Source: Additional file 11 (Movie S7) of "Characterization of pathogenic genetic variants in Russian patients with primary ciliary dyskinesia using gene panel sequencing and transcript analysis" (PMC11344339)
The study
The authors examine 21 Russian families diagnosed with primary ciliary dyskinesia, an inherited disorder of motile cilia, combining clinical examination, gene-panel sequencing, transcript analysis and high-speed video microscopy of airway cells collected by brush biopsy.

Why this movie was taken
It is one of a set of 21 recordings, one per proband. It shows live, unstained respiratory ciliated cells from an 11-year-old girl (PCD-#07 II1), compound heterozygous for two frameshift variants in DNAH11, a dynein axonemal heavy chain gene. Cells were suspended in saline under a coverslip and viewed by phase contrast with a 40X objective; there are no fluorescent markers, and colour carries no label. The camera was set at 124 frames per second and files were viewed in slow motion. Recordings were made in lateral and direct "top" projections; the first and last frames look like different views, but are unlabelled. No clock or scale bar is printed; playback slowing is not stated.

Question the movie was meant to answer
Do the cilia of this patient's cells move, and if so, with what stroke pattern and coordination?

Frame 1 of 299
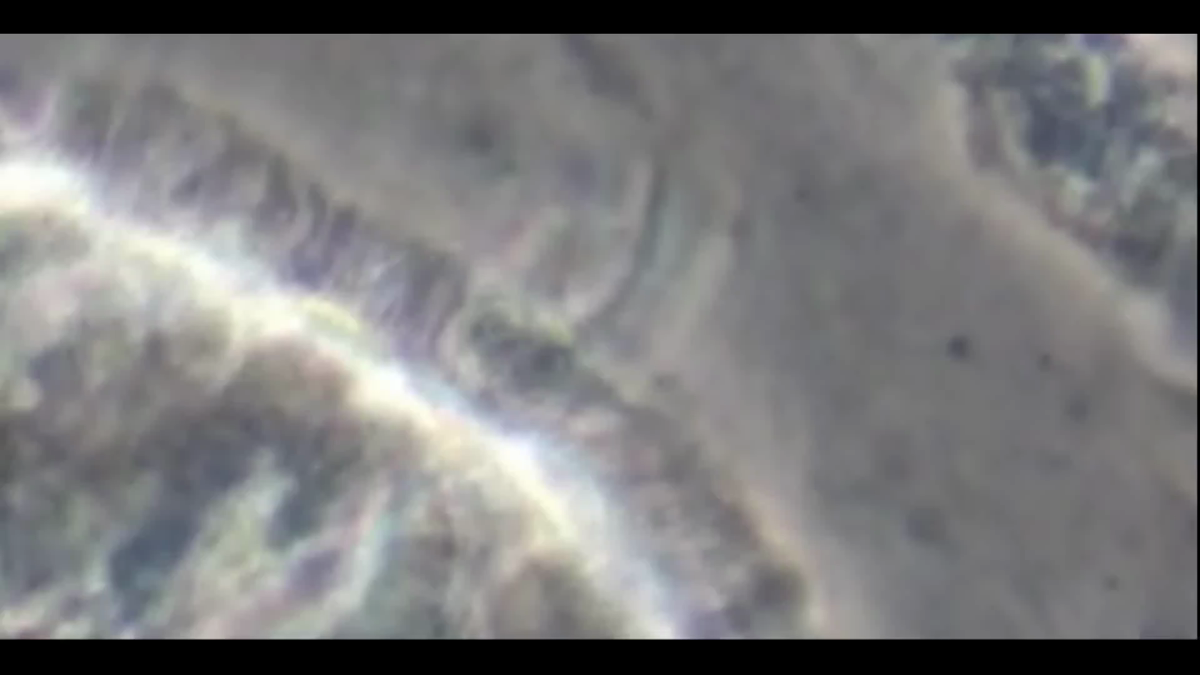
This is the edge of an airway epithelial sheet seen in profile: multiciliated cells with their apical surface forming the bright border (a phase halo adds to its brightness), and a dense fringe of cilia projecting into the saline. Each motile cilium contains an axoneme whose dynein arms slide neighbouring microtubule doublets, and timed switching of those dyneins turns sliding into bending. In healthy airways, cilia typically beat around ten times a second with a fast, nearly straight power stroke and a curled recovery stroke, slightly out of phase with their neighbours, and so propel mucus.

DNAH11 is an outer-arm heavy chain confined to the proximal axoneme. Other DNAH11 patients often have normal-looking axonemes, yet their cilia are stiff, shallow-beating and sometimes abnormally fast, or partly immotile. Two frameshifts probably leave this girl little functional protein, and the movie asks what motion remains.

For now, the cells have clearly built abundant cilia of fairly even length, so gross ciliogenesis is intact. Some shafts gather into tufts, a few gently curved, without an obvious shared stroke phase. A dark clump, probably mucus or cell debris, sits among the cilia with a strand trailing outward. A still cannot distinguish beating from arrest.

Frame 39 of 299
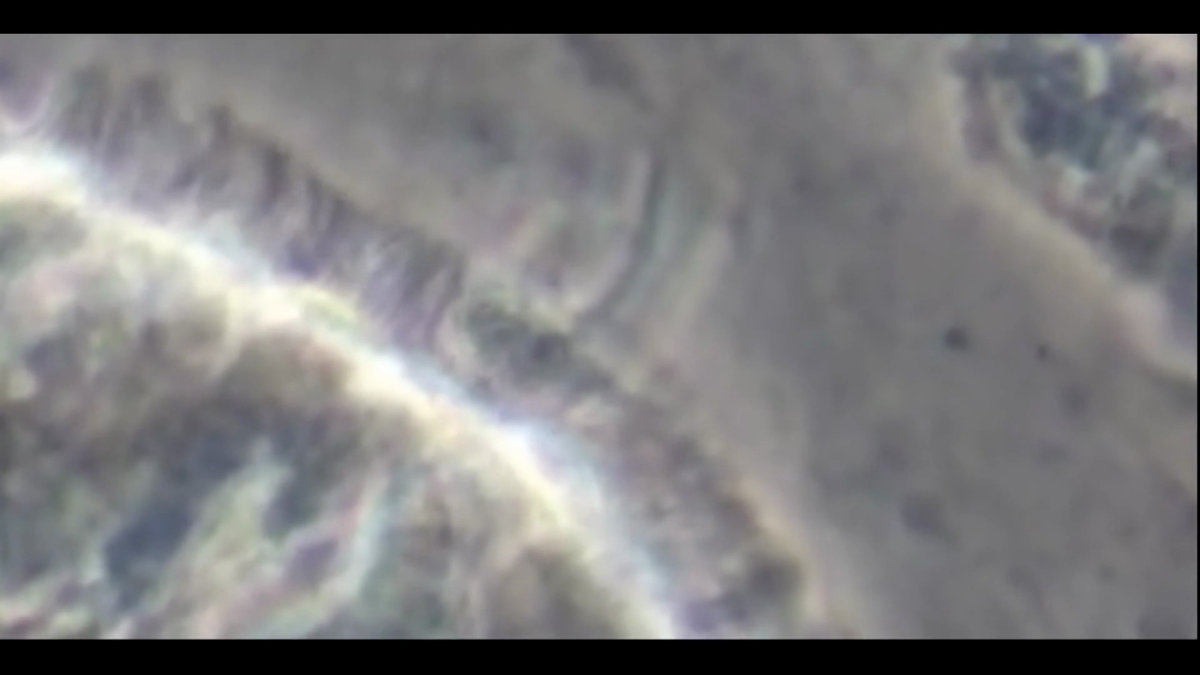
The patient's cilia are beating, so axonemal dynein still bends them, but the vigour differs along the sheet. In the stretch farthest from the clump, tufts lean toward the clump, arch over at their tips (around frames 21–23), fade, probably as shafts swing out of focus, and stand up again about every ten frames. Their tips swing by roughly a quarter of the visible cilium length, so this is a real bending stroke, although power and recovery phases cannot be told apart. Nearer the clump the cilia beat faster and much less widely, with about six frames per cycle and tips moving less than a tenth of a cilium's length. Cilia beyond the clump move too, by about a tenth.

Inner arms and outer arms that do not need DNAH11 probably drive this. In other DNAH11 patients, even siblings, beating ranges from nearly static to rapid and ineffective (PMC7690114). Cells, clump and saline specks all drift together by about a tenth of a cilium's length; beneath that shared drift the cell bodies hold still and the specks hardly move relative to them, so no strong propulsion shows.

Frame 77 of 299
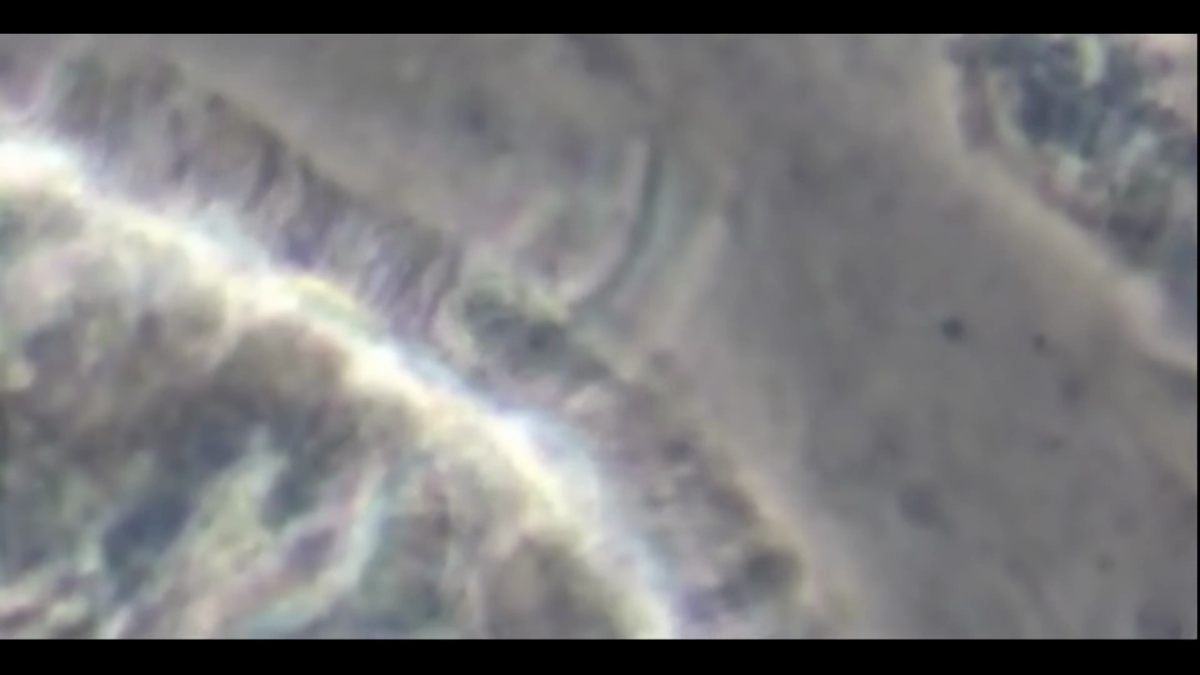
The ciliated cells keep each rhythm they began with, so this is sustained motility with the axonemes still hydrolysing ATP. In the stretch farthest from the clump, tufts again arch over at the tip (around frames 73–76) and straighten on a cycle of about ten frames, with bending visible well down the shafts. In many cycles the bend appears in one tuft and then in the next one toward the clump, over about one cilium's length. That could be short-range phase coupling, or simply shafts sweeping past each other. Losing DNAH11 would be expected to weaken bending near the base, but the bright apical halo hides that region.

Next to the clump the cilia keep their small beat of about six frames. Beyond it they move more, by about a tenth of a cilium's length, mixing cycles of roughly eight and six frames, so those cells are motile too. The clump and strand stay attached. Specks and cells still drift together, with little movement between them: the beat produces little visible transport here, consistent with poor clearance but not a measure of it under a coverslip.

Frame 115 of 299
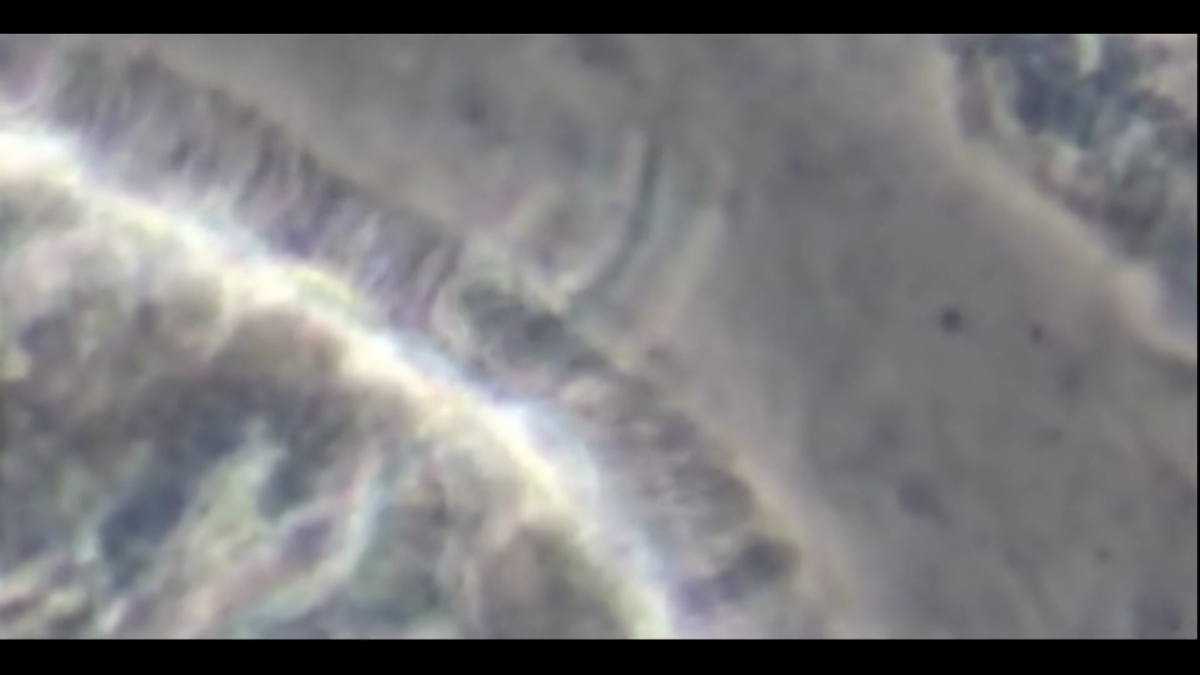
The cilia beat on without a change of mode, and neighbouring stretches of the same sheet run at different rates. Tufts farthest from the clump cycle about every ten frames, those next to it about every six, and those beyond it roughly every eight or six. A single metachronal wave therefore cannot be running along this whole fringe. Within the slower, wider-beating stretch, tufts about one cilium's length apart do keep a fairly steady phase, so coupling survives locally, probably within one cell or between immediate neighbours through shared fluid. The shared lean at the end (around frames 114–116) is one phase of that recurring stroke, since tufts are arched just before it, near frame 108.

Different rates and amplitudes side by side suggest cells differ in dynein output or mechanical load. A tilt of the stroke plane could reduce the apparent amplitude but not change the rate. The clump and strand hold position on the sheet. Specks and epithelium move together by about a tenth of a cilium's length, so this is drift of the whole preparation, with no clear ciliary pumping.

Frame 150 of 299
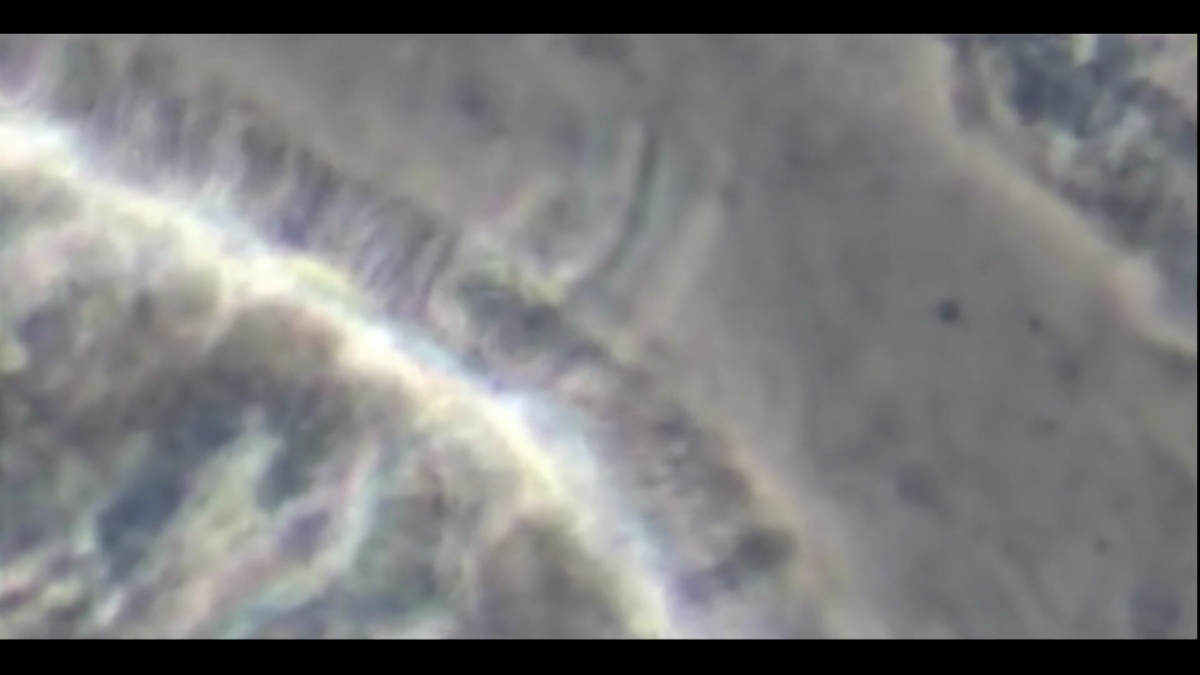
The cilia hold the same beats they began with: cycle lengths and stroke strength in each stretch are almost unchanged, which suggests a stable property of these axonemes rather than a failing preparation. In the stretch farthest from the clump a tuft straightens, then hooks over toward the clump until its tip crosses the neighbouring tuft (around frames 122–127), and breaks up into upright strands again. These shafts are not rigid rods; enough dynein works along them to form marked bends. Overlapping cilia at slightly different phases probably create part of this bundling, so a tuft need not be one coordinated unit.

Next to the clump the shafts stay nearly upright and tremble about every six frames; that small, quick beat is the part most like the stiff or rapid, ineffective motion reported in other DNAH11 patients (PMC7690114). Beyond the clump beating also continues. The whole preparation keeps drifting, and specks travel with the cells, near and far from the cilia alike, so again no transport by the cilia is evident.

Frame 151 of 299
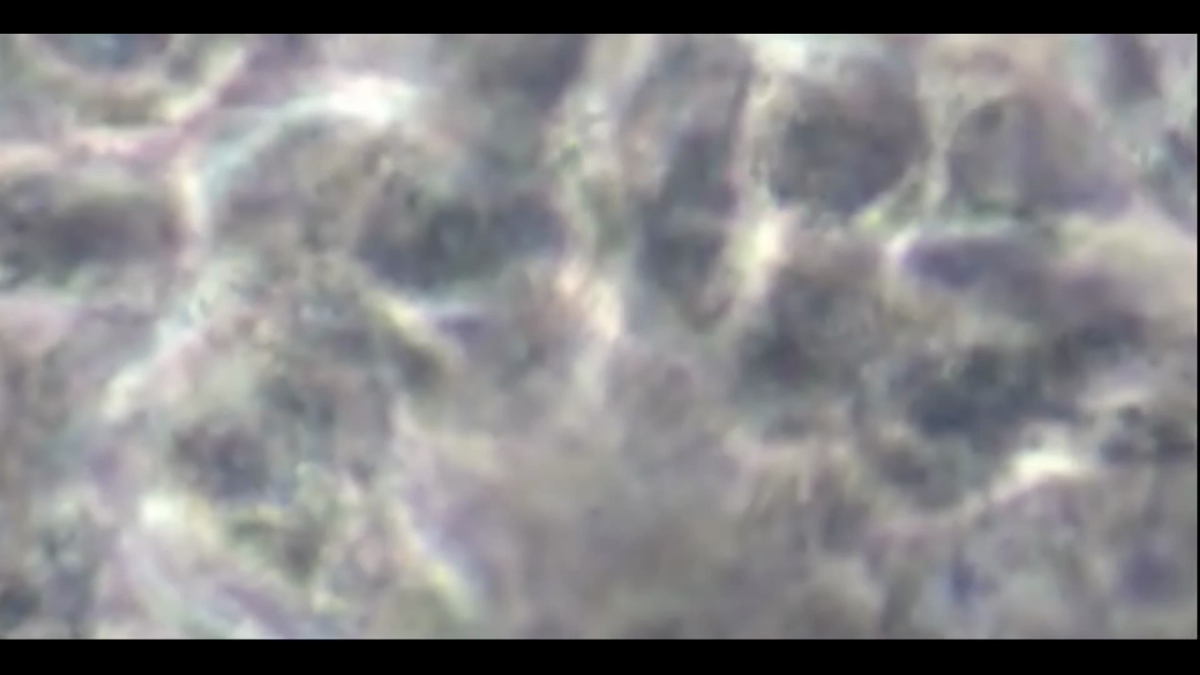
The patient's cells have not changed state here: the recording cuts to another view, probably the direct "top" projection, so nothing carries over from the profile, and no beating can be judged from this single frame.

Epithelial cells now fill the field, packed side by side, with bright, phase-refracting boundaries around darker, rounded or polygonal cell bodies. Fine stippling on several of them could be cilia seen nearly end-on, though cytoplasmic granules or microvilli could look similar. Short hair-like streaks near the lower cells may be cilia lying obliquely.

This angle can test what the side view could not: whether cilia sweep in one plane or gyrate, and whether neighbouring cells share a stroke direction, which depends on basal body alignment and planar polarity. If the proximal DNAH11 defect simply stiffens the beat, I would expect small back-and-forth displacements rather than wide rotation, but the following frames must show that.

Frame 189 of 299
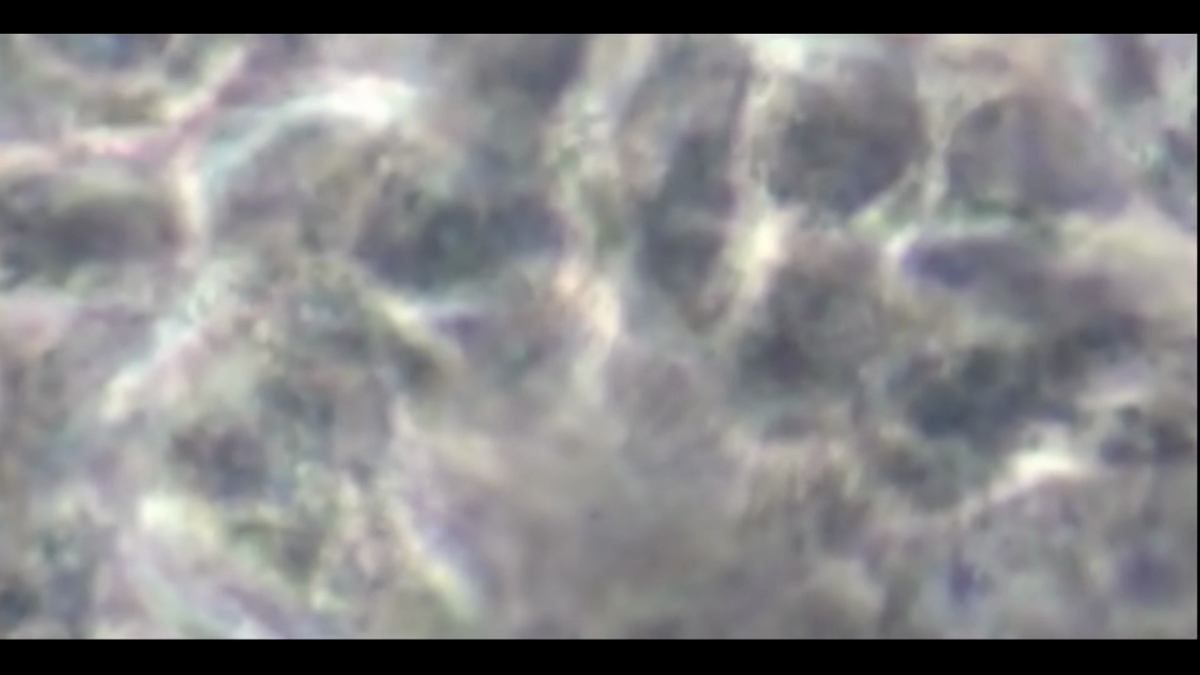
Cilia are beating in this view as well, in small patches where cells border the blurred grey gap. The hair-like streaks beside the lower cells flex from side to side, more at their free ends than at their roots, which supports reading them as cilia lying obliquely. Their brightness fluctuates about three times as strongly as that of the stippled and dark cells elsewhere. The edge of the pale cell across the gap also shimmers, probably from cilia seen nearly end-on, and the rim between them shimmers more weakly. The middle of the gap is the quietest region, so the shimmer belongs to cell edges rather than to fluid or debris in the gap.

The free ends move by only a small fraction of their visible length, less than the widest strokes in profile. The view may show different cells or a foreshortened stroke. No cilium can be followed around a circle, but the movement is too small to tell a planar stroke from a narrow rotation. Shared stroke direction, and hence basal body alignment, remains unresolved.

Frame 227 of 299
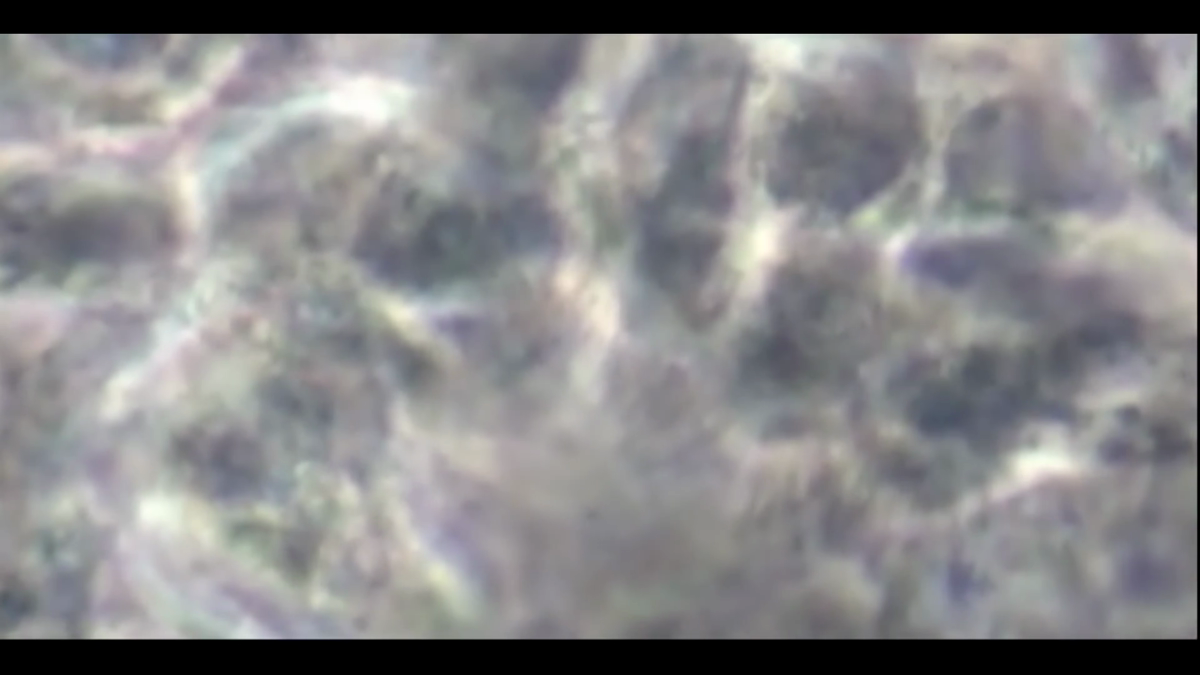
The epithelial cells hold their shapes and contacts while the ciliary patches at the edge of the gap keep beating. The rim beside the streaks and the facing rim across the gap both flicker with a cycle of about seven frames, faster than the ten-frame beat of the widest strokes in profile and slower than the six-frame beat next to the clump. The streaks flex more irregularly, probably because several cilia overlap at different phases. The other cells in view, stippled or dark, show nothing comparable; they may be non-ciliated or immotile, or carry cilia out of focus.

Known central-pair or radial-spoke defects can make cilia gyrate when seen from above. No obvious rotation appears here, though the strokes are too small to exclude it. The similar cycle on both rims need not mean coordination, since their phases cannot be matched across the gap. Beating in this second view strengthens the case that motility is widespread in the sample, while stroke plane and alignment between cells stay open.

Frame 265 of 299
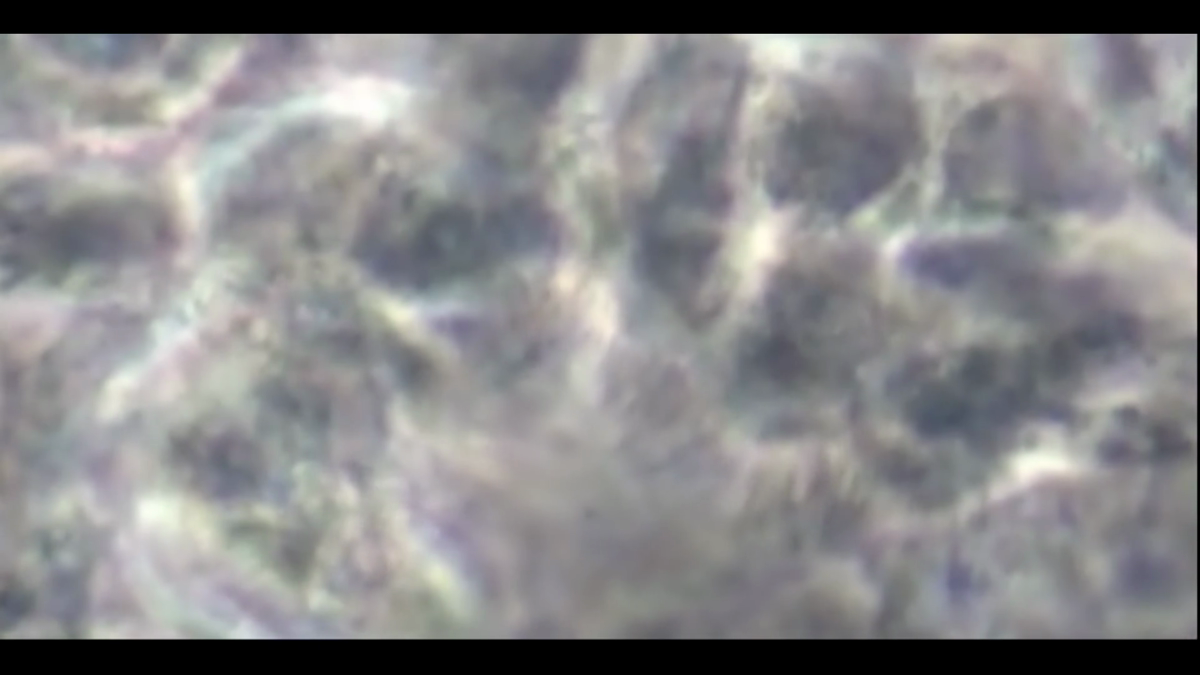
The ciliary patches go on beating, and the streaks are at their most active so far. From about frame 258 to 264 several shafts shift sideways together for a frame or two and then fall out of step, while the cell bodies above them stay fixed. Neighbouring shafts often move at different phases, as expected of a patch of cilia beating with weak mutual timing. The rim keeps its cycle of about seven frames. The edge of the pale, rounded cell still shimmers more than twice as strongly as static cells but with no clean rhythm, probably because many overlapping cilia point toward the viewer there.

Each stroke carries the free ends only a small fraction of their visible length, while roots move about half as much. That fits a small beat, although cilia beating partly toward or away from the viewer would look small as well. The shafts never swing widely around their base, so gyration still has no support, and no stroke direction is clearly shared between cells.

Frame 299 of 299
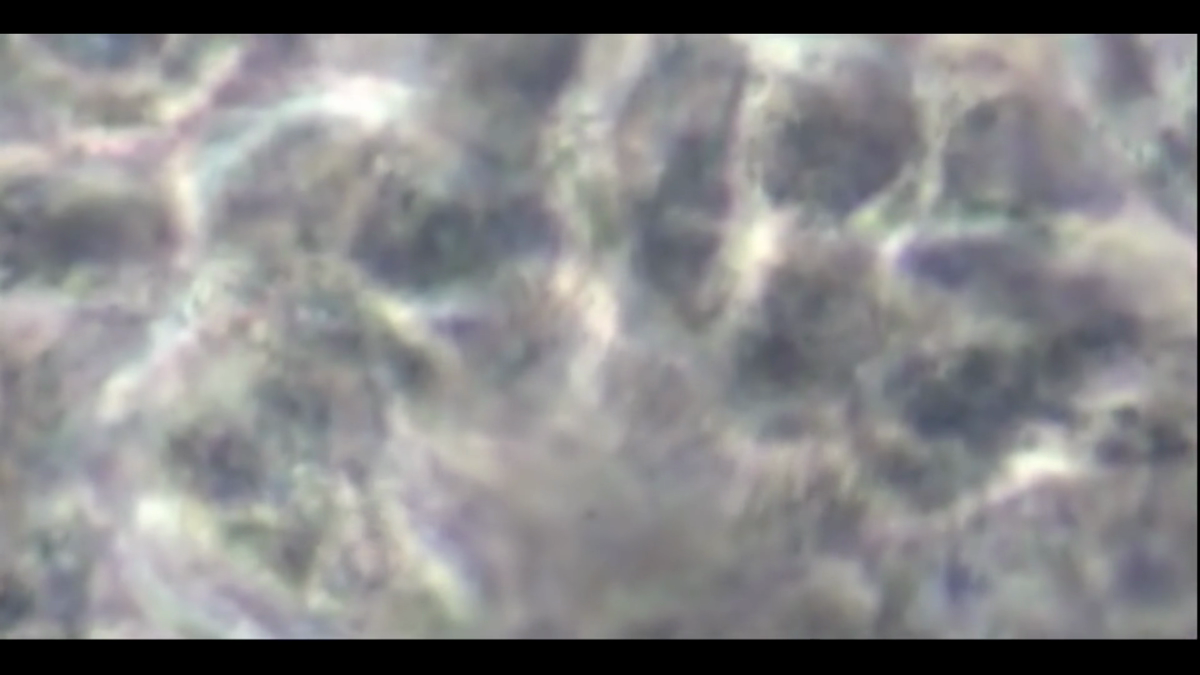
The cilia are still beating when the recording ends. The streaks and the pale cell's edge fluctuate about three times as strongly as static cells, as they have throughout this view, and the rim keeps its cycle of about seven frames. Motility is therefore stable here, as it was in profile, and confined to the patches bordering the gap; other cells in view may be non-ciliated, immotile or out of focus.

Together the two views show that this girl's cilia move, but unevenly: some bend widely, arching at the tip; others only tremble, some of them faster. Remaining dyneins probably still slide the doublets, while loss of proximal DNAH11 may limit bending in the weaker cilia; the movie cannot show where along the shaft the force is lost. Neighbouring stretches running at different rates would probably clear mucus poorly even where single strokes are wide. Gyration is not seen, but stroke plane and the alignment between cells remain unresolved.

